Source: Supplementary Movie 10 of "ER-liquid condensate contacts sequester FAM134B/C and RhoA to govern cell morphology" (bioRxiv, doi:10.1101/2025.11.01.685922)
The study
The authors use mouse pancreatic ductal adenocarcinoma (PDAC, KPC) cells to study the ER-phagy receptors FAM134B and FAM134C, the cAMP-binding protein PRKAR1A, and cell behaviour when cAMP is raised.

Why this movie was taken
It is one of a set of 3D spheroid collagen invasion assays comparing wild-type and knockout cells, with forskolin (FSK, which raises intracellular cAMP) or DMSO vehicle. This one is wild-type cells with FSK. A spheroid, grown for 3 days from about 4,000 seeded cells, was embedded in type I collagen. FSK (40 µM) was present for the final 20 h of the 40 h movie, so the earlier part is before treatment. Single-panel Incucyte brightfield, 4x lens, no fluorescent marker; 4 h intervals. The clock at lower right runs from 0d 0h 0m to 1d 16h 0m. Scale bar 1 mm; printed field 4.34 x 3.25 mm. Smaller objects away from the main spheroid are not identified by the paper.

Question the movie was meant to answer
How do the spheroid and its cells behave in the collagen over time, before and after FSK is added?

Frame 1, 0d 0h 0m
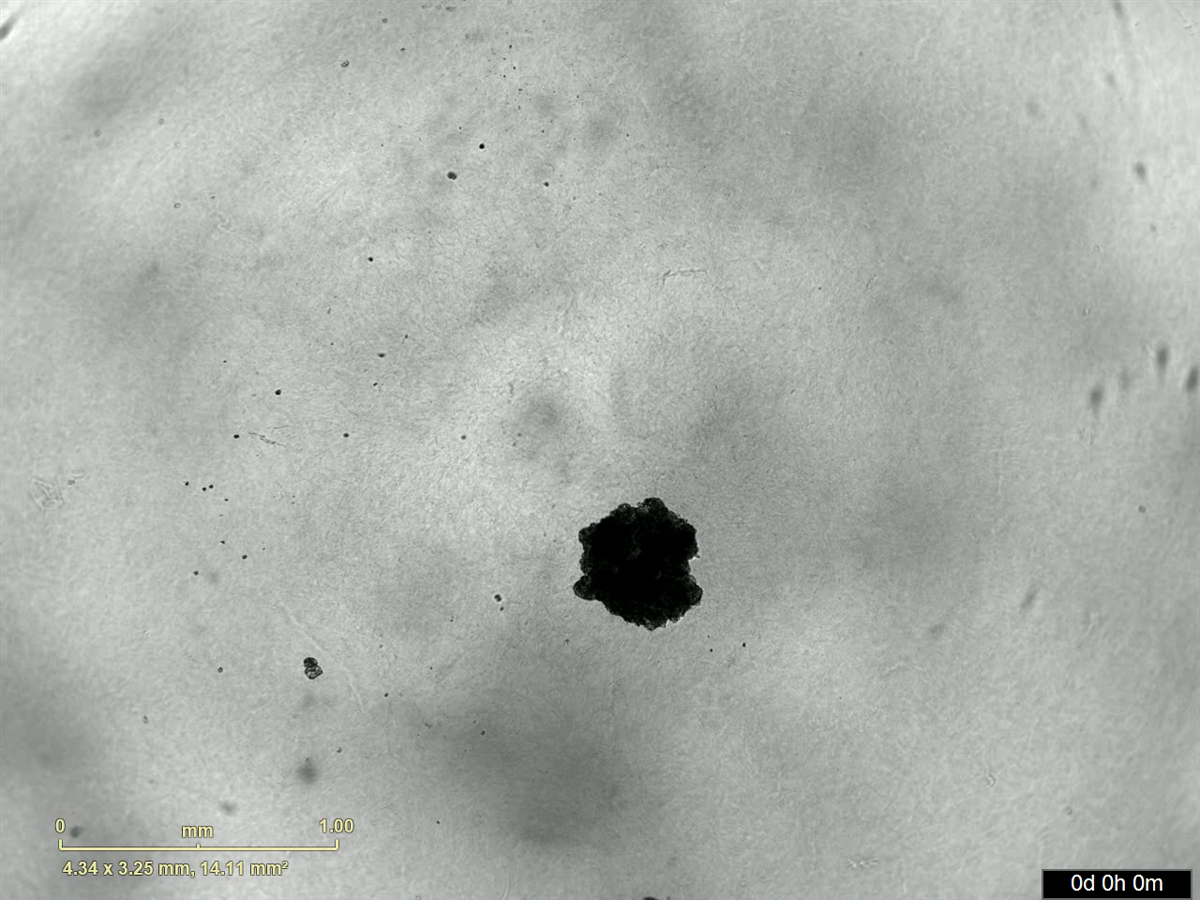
The system is a ball of mouse pancreatic cancer cells (wild-type KPC) packed together by cell-cell adhesion and now surrounded by type I collagen, the main fibrous protein of the stroma around these tumours. In other carcinoma spheroids, rim cells grip collagen through integrins, pull on it with actomyosin, and push out protrusions, sometimes cutting the fibres with proteases; they leave as strands or as single cells, while proliferation enlarges the mass. Forskolin, due for the last 20 h, activates adenylyl cyclase. The cAMP produced binds PRKAR1A, the regulatory subunit that restrains PKA, and frees the kinase, which can alter adhesion, contractility and growth. The first 20 h therefore serve as this spheroid's own baseline.

At the start the cells have not invaded. The spheroid is compact, about 0.45 mm across, and too thick for light to pass, so its interior cannot be judged for viability. Its margin is lobed, with rounded buds of cells that probably formed during the three days of growth, since no spikes or strands reach into the gel. The nearby collagen shows no obvious radial alignment that would suggest strong pulling. The small bodies scattered away from it could be shed cells, clusters or debris; they lie too far off to count as invasion.

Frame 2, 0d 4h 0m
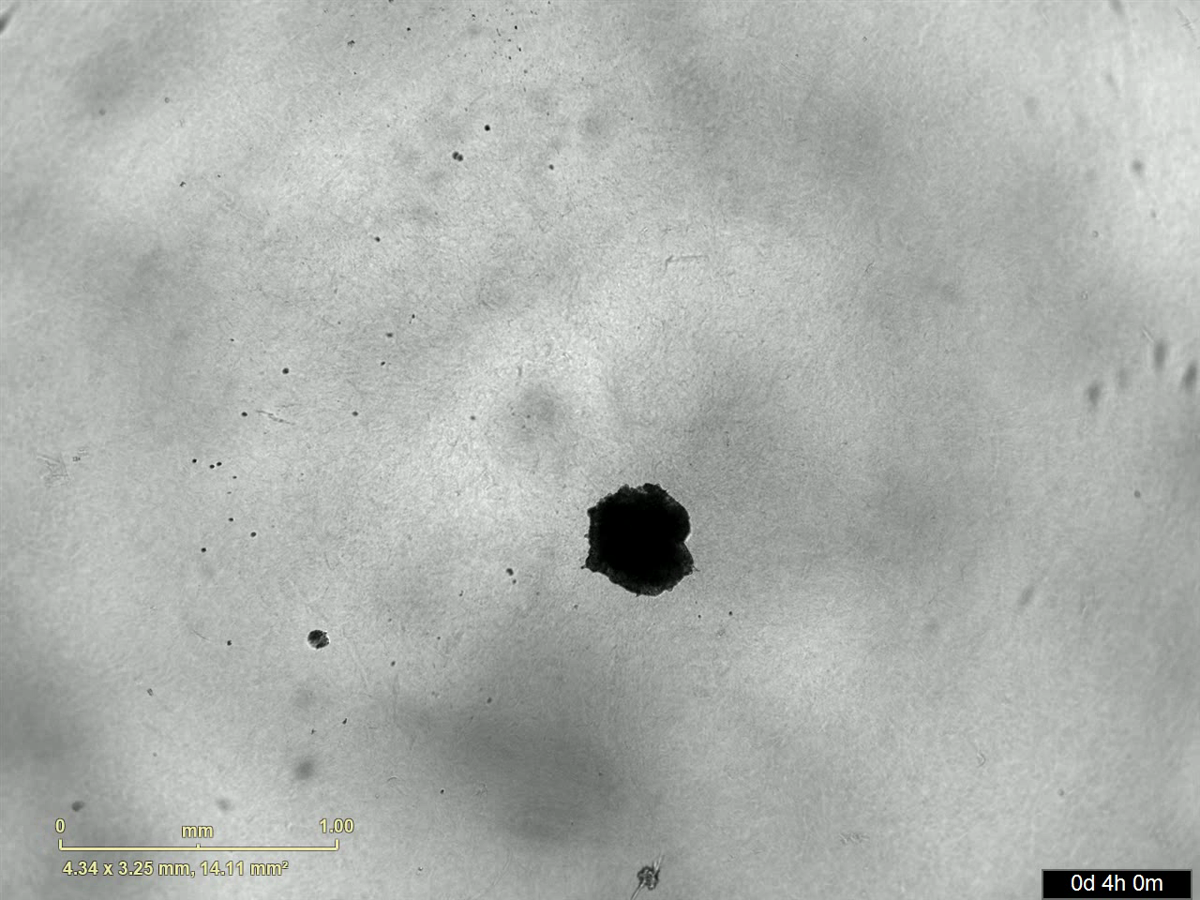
The spheroid is contracting and has begun to engage the collagen, well before forskolin. Its width falls from about 0.45 to 0.4 mm, its rounded buds merge into a smoother rim with one remaining cleft, and its edge darkens as cells pack more tightly. Cadherin adhesion and actomyosin tension probably drive this compaction; cell loss could contribute, but no burst of shed cells appears around it.

The gel is being drawn in as well: beyond a shared drift, small bodies on either side and below, and a fibre above, have all moved closer to the spheroid. Rim cells are therefore probably pulling on collagen through integrins, although general gel shrinkage could add to this. A few short spikes now project from the margin, probably first protrusions, but no strands or single cells have left. One distant cluster has rounded up, and another, at the field edge, bears thin processes, suggesting that some of these bodies are live cells.

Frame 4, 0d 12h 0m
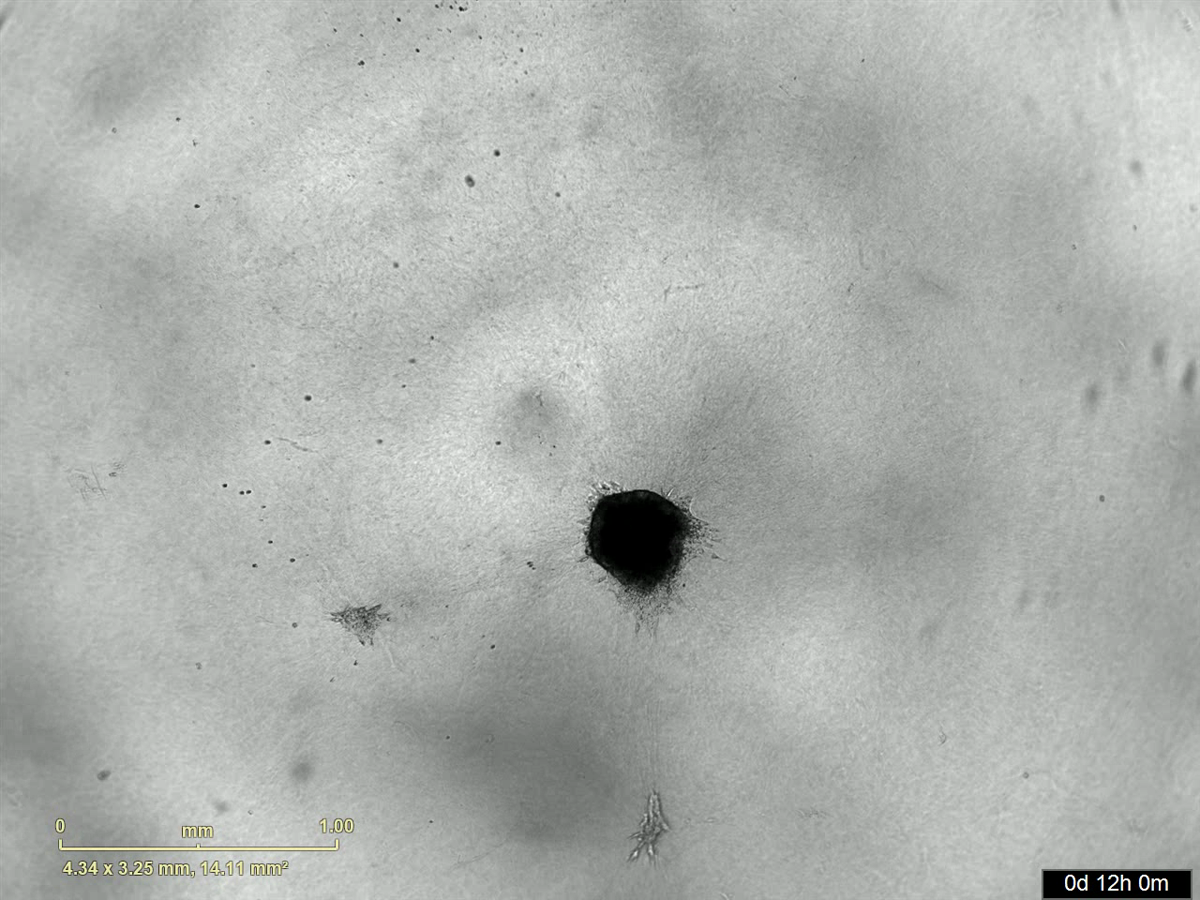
The spheroid has begun collective invasion of the collagen, still about 8 h before forskolin, so these cells can invade without the drug. Rim cells extend spiky, branching strands that remain attached to the mass, mainly from the lower and right margins, and the longest reach roughly 0.15 mm. The core rounds up and loses its cleft, so cohesion inside continues while the edge advances; no clearly detached cells are visible.

The collagen is being remodelled too. Fine lines now run between the spheroid and the cluster below, whose processes point back at it, and fainter ones lead toward the left cluster, which has spread into a star. Both clusters are therefore probably live cells pulling on a shared matrix, and tension-aligned fibres could guide strands along them. Both sit about 0.16 mm closer. Small bodies in the gel also converge, by about 0.1 mm above the spheroid, 0.13 mm to its left and up to about 0.2 mm at the lower left, while those near the right edge hardly move. Gel contraction thus probably carried much of the clusters' approach, rather than migration alone.

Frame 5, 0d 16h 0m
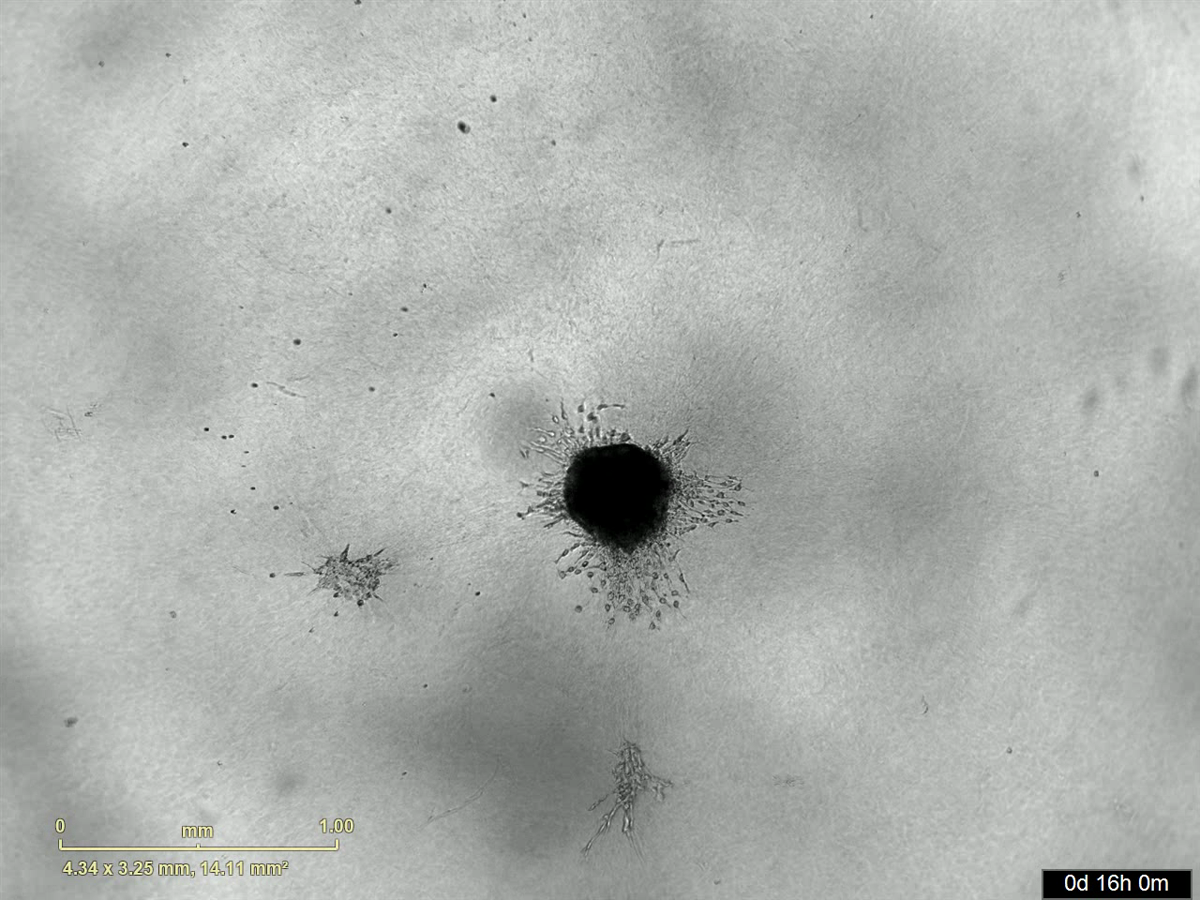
The spheroid is now invading rapidly and its front is breaking up into individually resolved cells, still about 4 h before forskolin is due. The strands seen earlier have given way to radiating files of spindle-shaped and rounded cells with thin processes. Cells now surround most of the core, and the farthest reach about 0.27 mm below and to the right, up from 0.15 mm. That is roughly 30 µm/h at the front, which points to migration more than growth. Several cells below look separate from the mass, probably because cell-cell adhesion has loosened at the tips, although fine or out-of-focus links could remain. The paper's DMSO companion spheroid shows only short cohesive points at this time, so the scattering here sets the two apart before the scheduled drug.

The two satellite clusters have also spread into branching groups, and the left one has rounded cells along its lower edge, which supports their being live, invasive cells. Surrounding bodies no longer converge and some recede slightly, while the whole gel shifts by about 0.16 mm and turns by about 2°. A disturbance of the gel, rather than lost traction, could therefore explain the pause.

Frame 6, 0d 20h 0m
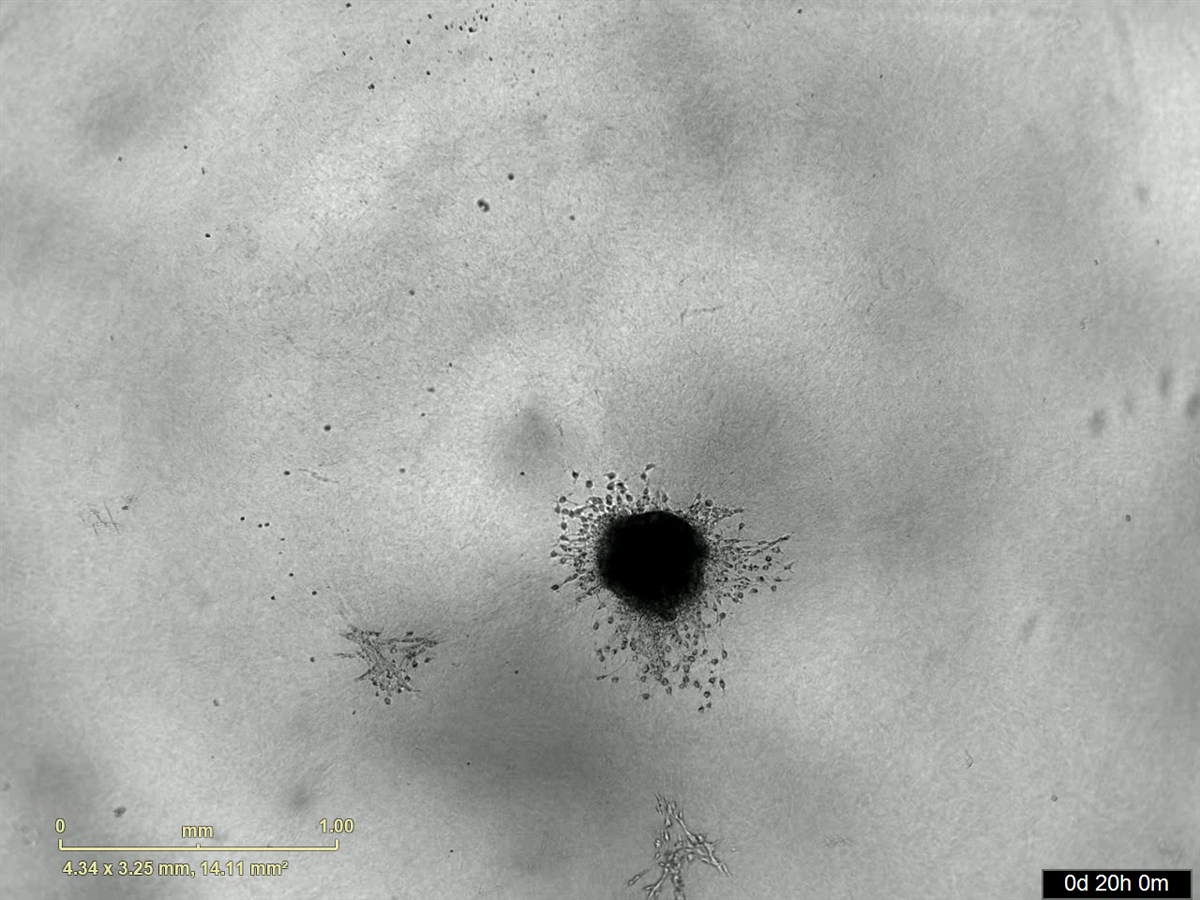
The spheroid is still invading, but more slowly, and many of its emigrating cells have changed shape. The lower and right fronts gain only about 0.05 mm in 4 h, against roughly 0.1 mm in the previous interval, while the left front barely advances. More cells fill the halo, yet the core keeps its width. Many spindle-shaped cells, especially at the upper left, are now rounder and darker with thin tails; those on the right remain more elongated.

This clock time is the scheduled forskolin addition. The gel has moved by about 0.27 mm and turned by nearly 3°, and marks fixed to the well have shifted too, as they have in the companion wells, so the plate was probably handled. The frame cannot show whether it precedes or follows dosing. Rapid cAMP–PKA signalling could lower RhoA-driven tension and loosen cell–matrix attachment, producing rounding. Cooling during handling, division or a focus change could do likewise. Rounding is not uniform: the left satellite has rounded cells along its lower edge, some already there at 0d 16h, but keeps long processes elsewhere, and the lower satellite stays mostly elongated. This frame is therefore best treated as the transition, not proof of a drug response.

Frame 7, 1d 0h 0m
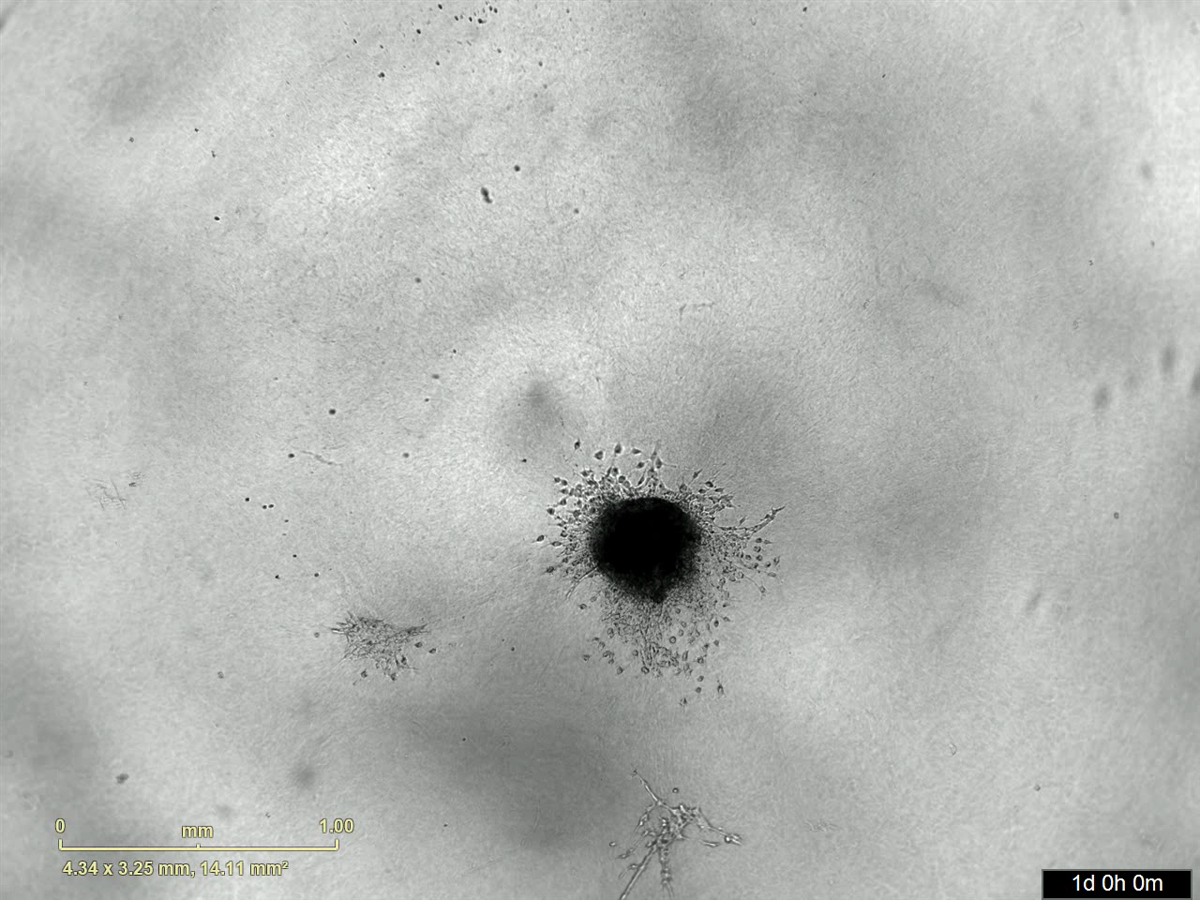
In the first 4 h of scheduled forskolin exposure, the spheroid keeps releasing cells, but its front advances slowly. Measured from the core, the upper and left fronts gain roughly 0.03–0.04 mm, the lower front slightly less and the right front almost nothing. A fine mesh of cells and processes thickens close to the lower core, which hardly changes width, so the halo is filling in more than spreading.

Many emigrants, especially at the upper left, remain compact with thin tails. That persistence makes brief cooling or mitotic rounding less likely as the explanation. The lower satellite now shows finer branches with rounder bodies along them, while the left satellite keeps the separate rounded cells it already had. Rounded bodies with thin branches follow PKA inhibition of RhoA in a prostate cancer line (PMC3510439), but in breast cancer cells rounded, amoeboid invasion instead goes with high Rho/ROCK activity (PMC8521318), so shape alone cannot tell which way tension has changed. Contractility is probably not abolished: distant bodies on several sides lie about 0.02–0.04 mm nearer the spheroid. The slowing began before any established exposure, so it cannot be assigned to forskolin.

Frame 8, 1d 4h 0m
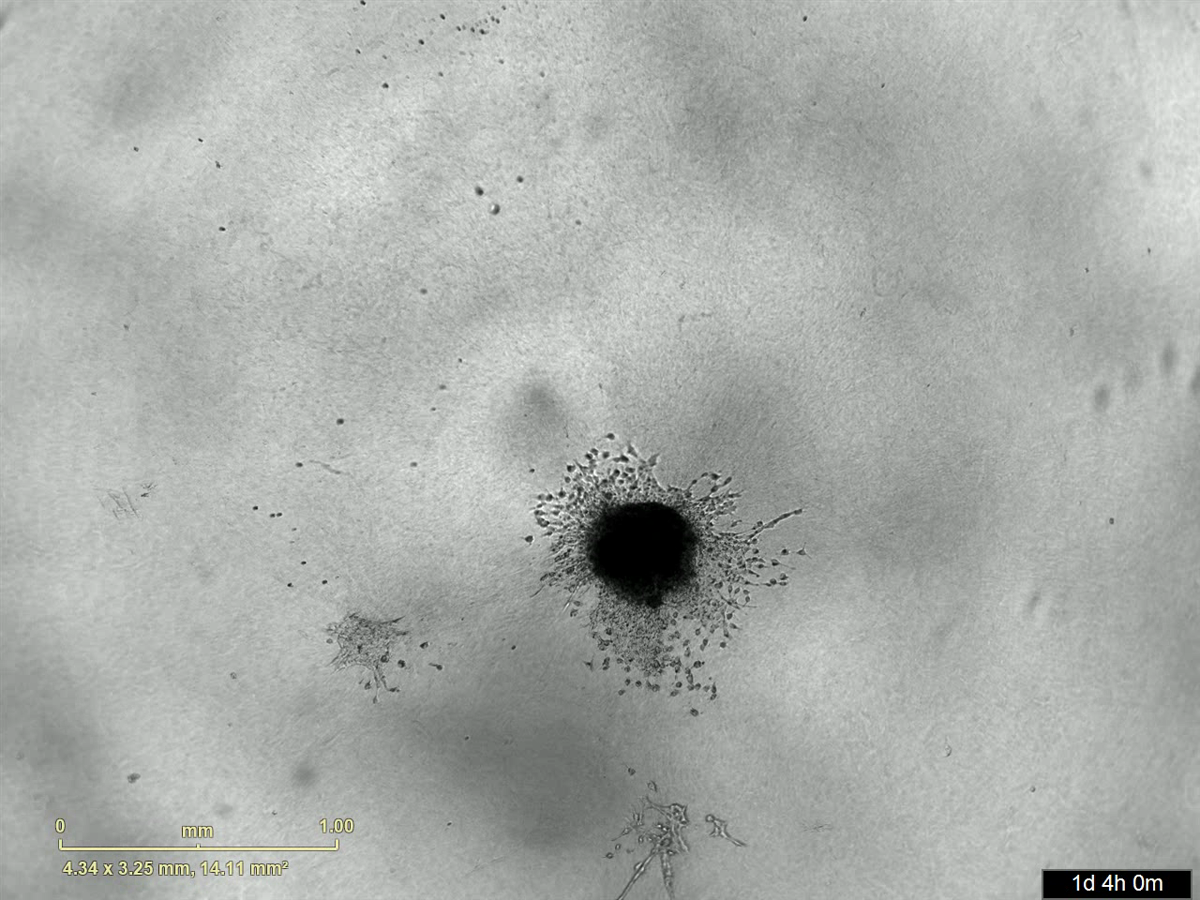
The spheroid is still invading through scheduled forskolin hours 4–8, mostly as individual cells. The right front, nearly stalled before, gains about 0.08–0.09 mm from the core, led by a persistent multicellular strand and scattered cells; the upper front gains about 0.05 mm, the left and lower fronts about 0.03 mm. This uneven recovery argues against a lasting forskolin-induced arrest. More cells crowd the halo while the core keeps its width, so continued emigration, perhaps with division, is replacing or outpacing cell loss at the rim.

Compact cells with short tails now dominate much of the halo, and the lower mesh looks more granular. In the lower satellite, the process that pointed toward the spheroid has given way to separate bodies and a side branch has detached, suggesting weaker cell–cell links or process retraction. cAMP–PKA lowering RhoA tension could contribute, but distant bodies still converge slightly, so some traction on collagen probably persists. Without the vehicle control, neither the rounding nor the renewed advance can be assigned to forskolin.

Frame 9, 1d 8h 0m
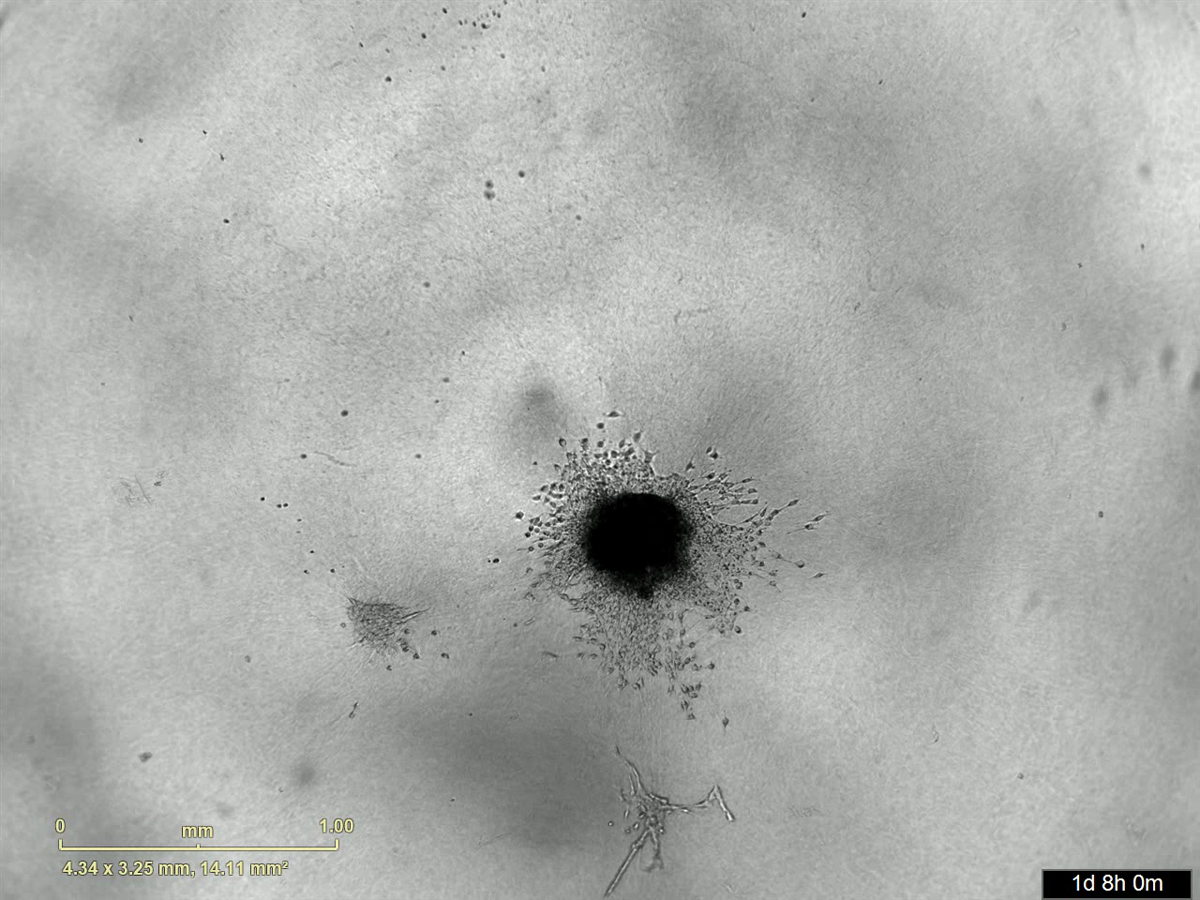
Over scheduled forskolin hours 8–12 the spheroid keeps invading. From the core, the right front gains about 0.09 mm, the lower about 0.06, the upper about 0.04, and the main left front almost nothing. Separate elongated cells now lead where the right strand tip was, so that strand has probably broken into single cells. Upper-left cells stay compact, while many lower ones look more angular in a clearer mesh, although focus may contribute.

Some contractility probably persists. The left satellite condenses with fine lines radiating into the gel, probably tensed collagen, and distant bodies come roughly 0.01–0.04 mm nearer the spheroid. Slow shrinkage of the whole gel could add to that approach, since a companion gel (ΔPrkar1a with forskolin) converges by a similar amount. The lower satellite again has a long process toward the spheroid, and its side branch appears rejoined, so the separation noted at 1d 4h was reversible or partly out of focus, not lasting loss of links. Any cAMP–PKA reduction of RhoA tension is therefore probably partial, transient or local, and nothing here reports it directly.

